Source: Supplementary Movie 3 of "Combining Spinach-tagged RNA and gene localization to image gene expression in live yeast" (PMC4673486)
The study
The authors tag single yeast genes with one Spinach aptamer, an RNA sequence that fluoresces green when it binds the dye DFHBI, and use spinning-disk confocal microscopy with image denoising to follow messenger RNA in living Saccharomyces cerevisiae.

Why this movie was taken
STL1 is a gene that responds to osmotic shock. This movie shows the mutant nup60Δ, which lacks Nup60, a protein of the nuclear basket of the nuclear pore complex; a companion movie shows wild type. Cells received 0.4 M NaCl with DFHBI in the medium. Green is the STL1-Spinach channel; red is Nup159-mCherry, a nuclear pore protein marking the nuclear periphery. Single merged panel. A Z-stack of 14 planes was taken every 20 s, starting 2 min after salt; each frame is a maximum projection of 6 denoised planes. The printed clock runs from 02:00 to 12:00, read as min:s after salt. Many frames in the file are repeats. Scale bar 5 µm.

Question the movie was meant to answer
In cells lacking Nup60, does the STL1 RNA signal change after salt, and if so when and where relative to the nuclear periphery?

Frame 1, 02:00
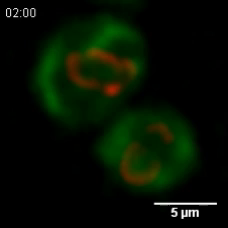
Each yeast cell here has just been stressed by salt, which draws water out and activates the Hog1 MAP kinase. From other work, Hog1 enters the nucleus within minutes and, with the transcription factor Hot1, switches on STL1, which encodes a glycerol importer that helps restore osmotic balance. The new mRNA is packaged and exported through nuclear pores. Nup159 sits on the cytoplasmic face of the pore, where it helps release exported mRNA; Nup60 lies on the nuclear side and anchors basket proteins such as Mlp1. Hog1 can phosphorylate Nup60 in vitro, and fixed nup60Δ cells show altered STL1 mRNA export 20 min after this dose of salt (PMC3682539). Deleting Nup60 here asks whether the live STL1 RNA response still occurs, and where.

At 2 min, neither cell shows a distinct STL1-Spinach focus in the nucleus or at its rim. Diffuse signal fills both cells. The upper cell already carries two curved bands along its cortex, roughly three times brighter than its inner cytoplasm, and the lower cell has brighter patches near its edge. These bands are in place before an STL1 response would be expected, so they are probably an autofluorescent or dye-binding organelle, such as mitochondria, or dense cortical cytoplasm. The upper nucleus is about as bright as the inner cytoplasm, so RNA is not visibly enriched there. Nup159 outlines both nuclei as broken arcs, and one nucleus carries a bright spot on its rim, possibly clustered pores. The cells appear to be at a pre-response baseline, although a weak transcription site could be hidden.

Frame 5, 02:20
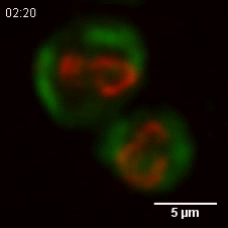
Neither nup60Δ cell shows STL1 RNA accumulating by 2 min 20 s: no STL1-Spinach focus has formed inside a nucleus or along its Nup159-marked rim. The total signal instead falls by about a sixth in 20 s, mostly from the diffuse part, while the cortical bands of the upper cell keep their brightness. A loss this fast is probably bleaching of diffuse dye fluorescence, and it would mask a small gain in RNA. The upper nucleus has lost the same diffuse signal and is again no brighter than the inner cytoplasm. If Hog1 is already nuclear, STL1 may still be at the stage of recruiting factors and remodelling chromatin, or making too few tagged RNAs to detect.

The nuclear envelope does look different. In the upper cell, Nup159 now marks a smaller loop with a separate patch where the far end of the elongated outline was, while the other nucleus has a more continuous rim. Faint Nup159 was cut off in the first frame, so part of this filling-in is display. Nuclear movement or reshaping after water loss could contribute, as could a change in sampled depth. The bright rim spot stays in the same place on the loop, although other stretches of rim now match it, so a local cluster of pores remains possible.

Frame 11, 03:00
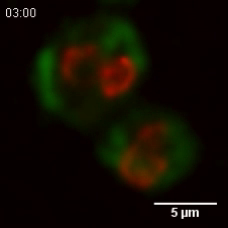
Neither nup60Δ cell shows a clear STL1 RNA response by 3 min: no STL1-Spinach focus appears inside the nuclei or along their rims. The total signal has dropped by about another sixth since 02:20, and the haze within the lower cell's wider nuclear lobe has dimmed with it, so that haze does not indicate newly started transcription. The loss comes from the diffuse cytoplasm; the upper cell's far cortical band is as bright as before. Fading background with a stable band fits bleaching plus a structure that resists it, rather than RNA moving to the cortex. STL1 may still be silent, or its transcripts too few to detect.

The upper cell's nuclear envelope appears two-lobed. At 02:40 Nup159 traces a broad arc joined to a smaller loop; by 03:00 the link is faint and the smaller lobe is a compact ring. The patch I described at 02:20 was therefore probably an edge of this second lobe. The bright stretch on the rim persists on the compact lobe. A nucleus folding around a vacuole as the cell loses water could look like this, as could closed mitosis, although sampled depth may explain the lost link. Complete separation is not established.

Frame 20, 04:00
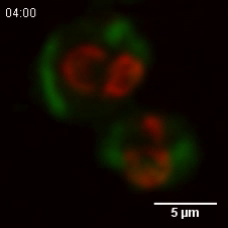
Four minutes after salt, the nup60Δ cells still show no recognisable STL1 RNA response. No STL1-Spinach focus persists in either nucleus or at its rim. The signal keeps falling, by about a fifth since 03:00, and the haze in the lower nucleus has dimmed by more than a third, the opposite of RNA building up there. The upper nucleus fades in step with the cytoplasm around it. Because the cortical bands dim less, the upper cell's signal is now concentrated in them. A slight overlap of Spinach signal with Nup159 at the outer corner of the upper cell's compact lobe is diffuse and borders a bright band, so it is weak evidence for a transcription site. STL1 may still be off, or producing too little tagged RNA to exceed background.

The upper cell's two nuclear lobes persist across the minute, making a momentary depth artefact less likely. They touch around 03:20 and look separate at 04:00, but do not move steadily apart as in anaphase, so a folded or indented nucleus is probably the better explanation. The lower nucleus also carries a narrow Nup159 extension that ends as a compact patch, perhaps an envelope projection or a second lobe seen edge-on. Without wild type here, this shape cannot be attributed to Nup60 loss.

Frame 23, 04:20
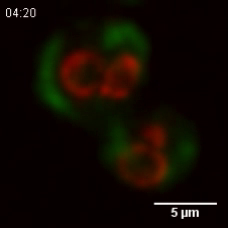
Neither nup60Δ nucleus shows STL1 RNA building up by 4 min 20 s: no STL1-Spinach focus has formed inside or along the Nup159-marked rims. The haze in the lower nucleus has faded rather than gathered into a spot, as expected if it was cytoplasmic background from above or below the nucleus. The overlap at the outer corner of the upper cell's compact lobe has thinned to a faint edge, which weakens it further as a candidate transcription site. The cytoplasmic crescents shift around dark, probably vacuolar areas without a clear overall gain.

The upper cell's two nuclear lobes meet again, and the larger one now forms a nearly complete ring, so the gap at 04:00 did not mark separation. The lower cell's Nup159 patch now abuts a rounder main ring, consistent with a connected lobe or envelope projection. Both cells probably have folded nuclei that move relative to the sampled planes, although continuity of the envelope is not resolved.

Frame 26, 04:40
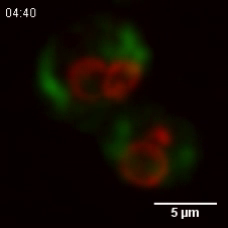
The nup60Δ cells still show no convincing STL1 RNA response at 4 min 40 s, because the changes in Spinach signal follow the cytoplasm rather than a fixed nuclear site. In the upper cell, one cytoplasmic crescent has become shorter and denser. The opposite one has shifted down against the compact lobe, where its signal again overlaps the Nup159 rim. That overlap is broad and continuous with the cytoplasm, and it has come and gone at this corner, so cytoplasm lying over the envelope explains it better than RNA held at a pore. The lower nucleus has a faint haze just inside its rim, no stronger than earlier fluctuations, though a weak transcription site there cannot be excluded.

The upper cell's larger nuclear lobe has moved about half a micrometre toward the compact one, and the two are now pressed together. This again argues against anaphase separation and fits a folded nucleus, probably shifted by neighbouring vacuoles. The lower cell's Nup159 patch stays beside a now more complete ring, supporting a persistent lobe or projection.

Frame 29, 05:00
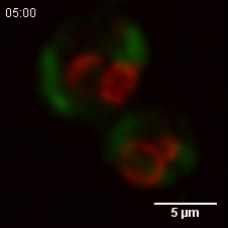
At 5 min after salt, STL1 RNA still does not stand out from background in either nup60Δ cell. At the compact lobe of the upper nucleus, the Spinach overlap has thinned to its upper edge as the neighbouring cytoplasmic crescent drew back. This supports overlying cytoplasm rather than RNA retained at a pore. The lower nucleus keeps a dim haze inside its rim, but the haze has shifted slightly without brightening into a focus, so it is weak evidence for transcription.

The nuclear envelopes keep moving. Nup159 now spans the compact lobe's interior as well as its rim, probably because the sampled planes graze its pore-studded surface. The larger lobe shows only an arc again; since its ring was more complete 20 s ago, tilt or depth explains this better than pore loss. In the lower cell, the Nup159 patch has moved about 1 µm around the nucleus, broadened and dimmed against the ring, as a mobile lobe or envelope projection would.

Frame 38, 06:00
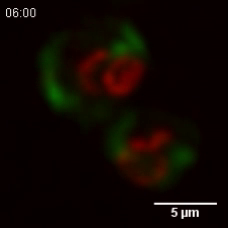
Six minutes after salt, STL1 RNA still cannot be separated from background in either nup60Δ cell, although the Spinach signal has become more uneven as the diffuse part fades. In the upper cell, signal spread to the cleft between the nuclear lobes at 05:20, withdrew by 05:40, and now forms a rounded clump there, outside the Nup159 rim. A cytoplasmic structure moving into the gap between the lobes explains this better than RNA leaving a pore. The far cortical band gathered brightness at one end by 05:40 and has dimmed slightly since, which suggests redistribution along the band. In the lower cell, two patches flank the nucleus. The one away from the upper cell overlaps the rim at 05:20 and then dims, while the one facing the upper cell brightens by 05:40 and overlaps the rim at 06:00. Both stood beside this nucleus earlier, so their changing balance is not the start of transcription at a new site.

The upper nucleus has shifted within its cell, and its larger lobe now cups the compact one, supporting a folded nucleus. In the lower cell, the Nup159 patch joins a strong band along the main ring, strengthening the case for a connected lobe or projection.

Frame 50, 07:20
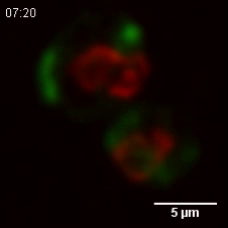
The nup60Δ cells still show no STL1 RNA signal at a stable nuclear site by 7 min 20 s, but the haze inside the lower nucleus roughly doubles between 06:40 and 07:20 while the rest of the signal keeps fading. This is the first clear gain within a nucleus, and it comes after the 4 min or more that the STL1 promoter needs to start in other work (0.2 M salt, PMC7311541). Newly made RNA could contribute. The haze is broad, has no fixed bright point and now merges with signal outside the rim, so an out-of-plane structure over the nucleus is at least as likely. The patch that overlapped this rim at 06:00 brightens by 07:00 but lies mostly outside it, then dims.

In the upper cell, Spinach signal overlapped the compact lobe's Nup159 rim from 06:20 to 06:40 and reached into the cleft at 07:00. It then drew back into a bright, rounded body whose centre is about 1.6 µm from the envelope. That retreat, and a width of over 1 µm, favour a mobile cytoplasmic structure over a transcription site, although exported RNA could contribute.

The upper cell's Nup159 outline now runs nearly continuously from the larger lobe to the compact one after a clear gap at 07:00, again supporting one folded nucleus. The lower cell's Nup159 projection remains attached to its ring.

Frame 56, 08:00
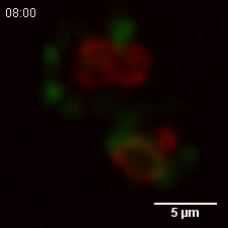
The nup60Δ cells still show no discrete STL1 RNA focus at 8 min, but Spinach signal now overlaps much of the lower nucleus's rim. A band appeared along the side facing the upper cell by 07:40, and by 08:00 it follows the Nup159 ring round toward the opposite cytoplasm, while the nuclear interior dims again. Tagged RNA near the envelope could contribute. However, the signal is broad, joins cytoplasmic patches at both ends and has no bright spot, so a structure lying over the nucleus is at least as likely.

In the upper cell, the far crescent has broken into two dimmer clumps, while the rounded body has stretched back into the cleft between the nuclear lobes. The upper nucleus itself is now almost dark, so any RNA inside it is far below the level of the crescents. Nup159 has dimmed too, so bleaching or a depth shift probably contributes to the Spinach loss; RNA decay need not be invoked.

Nup159 now traces both upper lobes as one notched outline, the strongest view yet of a folded nucleus. The lower projection, tethered by a tail at 07:40, is rounder and less clearly linked. The signal between it and the ring has not dropped, so it probably stays connected.

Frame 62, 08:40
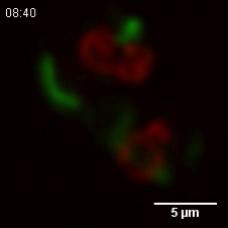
The nup60Δ cells still show no persistent STL1 RNA focus at 8 min 40 s, and the strongest Spinach signal remains cytoplasmic. In the upper cell, the two dim clumps became one continuous crescent by 08:20, which then lengthened along the cell edge, more than 2 µm from the envelope. Recovery within 20 s is too fast to credit to new mRNA alone; it fits a depth change at 08:00. The crescent is about as bright as it was early in the movie, while the cytoplasm around it has nearly gone dark. That contrast makes plain cytoplasm a poor explanation and favours an organelle such as a mitochondrion beneath the cortex, though localised RNA is not excluded. The cleft body brightened as it moved slightly outward, leaving a faint overlap on the compact lobe's Nup159 rim. This small patch could be RNA near pores, but it appears only now and lies beside the bright body.

The lower nucleus has lost most of its rim overlap and its interior is dim, so the signal at 08:00 was probably an overlying structure or blur. Its Nup159 projection stays joined to the ring. The upper lobes stay joined along one side while the nucleus tilts, as expected for a folded nucleus.

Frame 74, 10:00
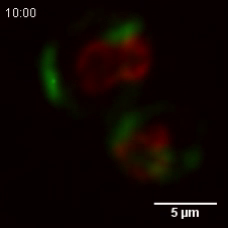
The nup60Δ cells still show no stable STL1-Spinach focus in a nucleus by 10 min, but the lower nucleus now gives the most sustained rim overlap so far. From 09:00, Spinach signal lies on its Nup159 rim on the side away from the upper cell, narrows to a bright streak at 09:20, then broadens across rim and interior by 10:00. A patch of similar brightness already stood beside this stretch of rim before 09:00, so the overlap is at least partly that patch shifting onto the nucleus. The 09:20 streak is brighter than the patch was, and tagged RNA at or near pores could contribute, but its changing shape argues against a fixed transcription site.

In the upper cell, a tiny bright spot appears at 10:00 in the far crescent, about 2 µm from the envelope. It could be an exported RNA particle, but is not a nuclear transcription site; one appearance cannot exclude denoised noise. The cleft body flattened across both lobes at 09:40, then drew back from the larger one, as a flexible organelle lying in the groove would. The 08:40 overlap on the compact lobe did not stay fixed, weakening it as RNA held at pores. A faint Spinach patch also lies on the bridge between the lobes at 10:00. Nup159 still joins both lobes, supporting one folded nucleus.

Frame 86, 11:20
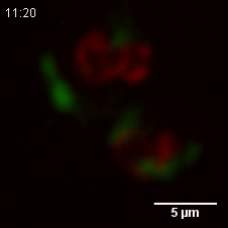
The nup60Δ cells still form no lasting STL1-Spinach focus in or on a nucleus by 11 min 20 s. In the upper cell, the cleft signal gathers from 10:40 into a rounded body beside the larger lobe at 11:00. It is about 1 µm wide, lies outside the Nup159 outline, and has become a dim wedge in the cleft 20 s later, so a moving cytoplasmic structure explains it better than a transcription site, though exported RNA could contribute. The faint patch on the bridge between the lobes is still there at 10:20 and fades by 10:40, too weak and brief to call a transcription site. The tiny crescent spot from 10:00 was gone by 10:20, so it is weak evidence for an RNA particle. The crescent itself lengthens along the cell edge, then pools toward one end, suggesting redistribution.

In the lower cell, the rim patch slides about 0.9 µm along the envelope at 10:40 and then holds that place; a second patch stands near the base of the Nup159 projection at 11:20. Its persistence makes it the best candidate here for pore-associated RNA, but that slide argues against a gene locus held at one pore and leaves a neighbouring organelle at least as likely. The upper nucleus remains two-lobed and joined, without anaphase-like separation.

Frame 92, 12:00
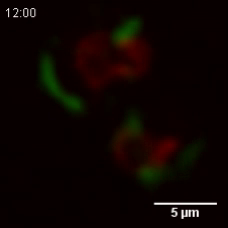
By 12 min, neither nup60Δ cell has formed a lasting STL1-Spinach focus inside its nucleus. In the upper cell, the dim cleft wedge gives way to a bright body near the cell edge at 11:40. A tip of Nup159-marked envelope reaches under it there, and by 12:00 it extends to the compact lobe's rim. The body is mostly outside the envelope and keeps changing shape, so a mobile organelle touching the nucleus explains it better than a transcription site, though exported RNA could contribute. Faint Spinach returns on the bridge between the lobes at 12:00 and cannot be followed further.

In the lower cell, the two patches merge by 11:40, then lie mostly outside a clearer ring, weakening the case for pore-held RNA. Its Nup159 projection now outshines the ring about twofold, as pores packed into a lobe or seen edge-on would. The upper nucleus stays joined while its larger lobe draws to a point, consistent with deformation by neighbouring organelles.

In other work, a reporter of the STL1 promoter needs more than 4 min to start after 0.2 M salt, and fewer than two thirds of cells respond (PMC7311541). In nup60Δ, STL1 mRNA was reduced or delayed under severe stress, and its export was altered after 20 min in 0.4 M salt (PMC3682539). Two cells without a clear response are compatible with weak or late expression, or with chance, and cannot be attributed to Nup60 loss.

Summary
Salt stress activates Hog1, which in other work enters the nucleus and, with Hot1, switches on STL1; the mRNA then leaves through nuclear pores. Nup60 anchors basket proteins on the nuclear side of those pores, and STL1 mRNA export is altered in fixed nup60Δ cells 20 min after 0.4 M salt (PMC3682539). In these two nup60Δ cells, the total Spinach-channel signal falls by about 80% from 02:00 to 12:00, mostly from the diffuse part, which suggests bleaching. Cortical crescents and patches are already present at 02:00 and hold much of their brightness, so they stand out as the background fades. The upper nucleus becomes almost dark by about 08:00. From 06:00, compact bodies came and went in the cleft of the upper nucleus. In the lower cell, a patch stays beside the rim and overlaps it most from 09:00 to 11:20. These signals could include exported RNA, but their early presence, size and movement fit organelles at least as well. Nup159 revealed a two-lobed upper nucleus by 03:00, later seen joined, and a mobile projection on the lower nucleus. Nup159 also dimmed by more than a third.

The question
The movie answers this partly. Spinach signal changes mainly by fading, not by a rise: the diffuse part is lost steadily, while crescents and patches seen from the start remain. Most of that signal lies outside the Nup159 rim. Inside a nucleus, the clearest gain is a broad haze in the lower cell that doubles between 06:40 and 07:20 and then fluctuates. The best rim candidate is the lower cell's patch, but it was beside the nucleus before any expected response and slides about 0.9 µm at 10:40. I therefore cannot name a time when STL1 switches on. In the wild-type companion movie the diffuse signal fades to a similar extent, yet a focus at one nuclear rim is clear by 02:48 and keeps its position to within a few tenths of a micrometre until 14:00. A fixed rim focus can thus survive the fading, and these nup60Δ cells show no equivalent. Wild type also has bright cytoplasmic spots, so not every spot in this channel is a transcription site. Weak transcription or dispersed RNA remains possible. Two cells without untagged or dye-only controls cannot show that Nup60 loss is the cause.

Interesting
1. The upper nucleus keeps two joined lobes for about nine minutes. It may be indented by a vacuole, as bilobed nuclei cradle vacuoles in mitotically arrested yeast (PMC10298490), or less likely be paused in closed mitosis. I am fairly confident of the shape, not the cause. Full Z-stacks with vacuole, DNA and spindle-pole markers, in wild type and nup60Δ before and after salt, would test this.

2. The lower nucleus carries a Nup159-rich projection that changes angle but stays near its ring and outshines it about twofold by the end. It could be an envelope extension or clustered pores. I am moderately confident that it is real; a link to Nup60 is speculative. An inner-membrane marker, a second nucleoporin, electron tomography and NUP60 restoration would distinguish these.

3. The upper cell's far crescent is present from 02:00 and persists to 12:00 at near its starting brightness while the diffuse signal around it almost disappears. It is too selective for plain cytoplasm, and could be a mitochondrion, another autofluorescent or dye-binding organelle, or localised RNA. The persistence is clear; the identity is not. Untagged cells with DFHBI, single-molecule FISH for STL1, and vacuole and mitochondrial markers would separate these.

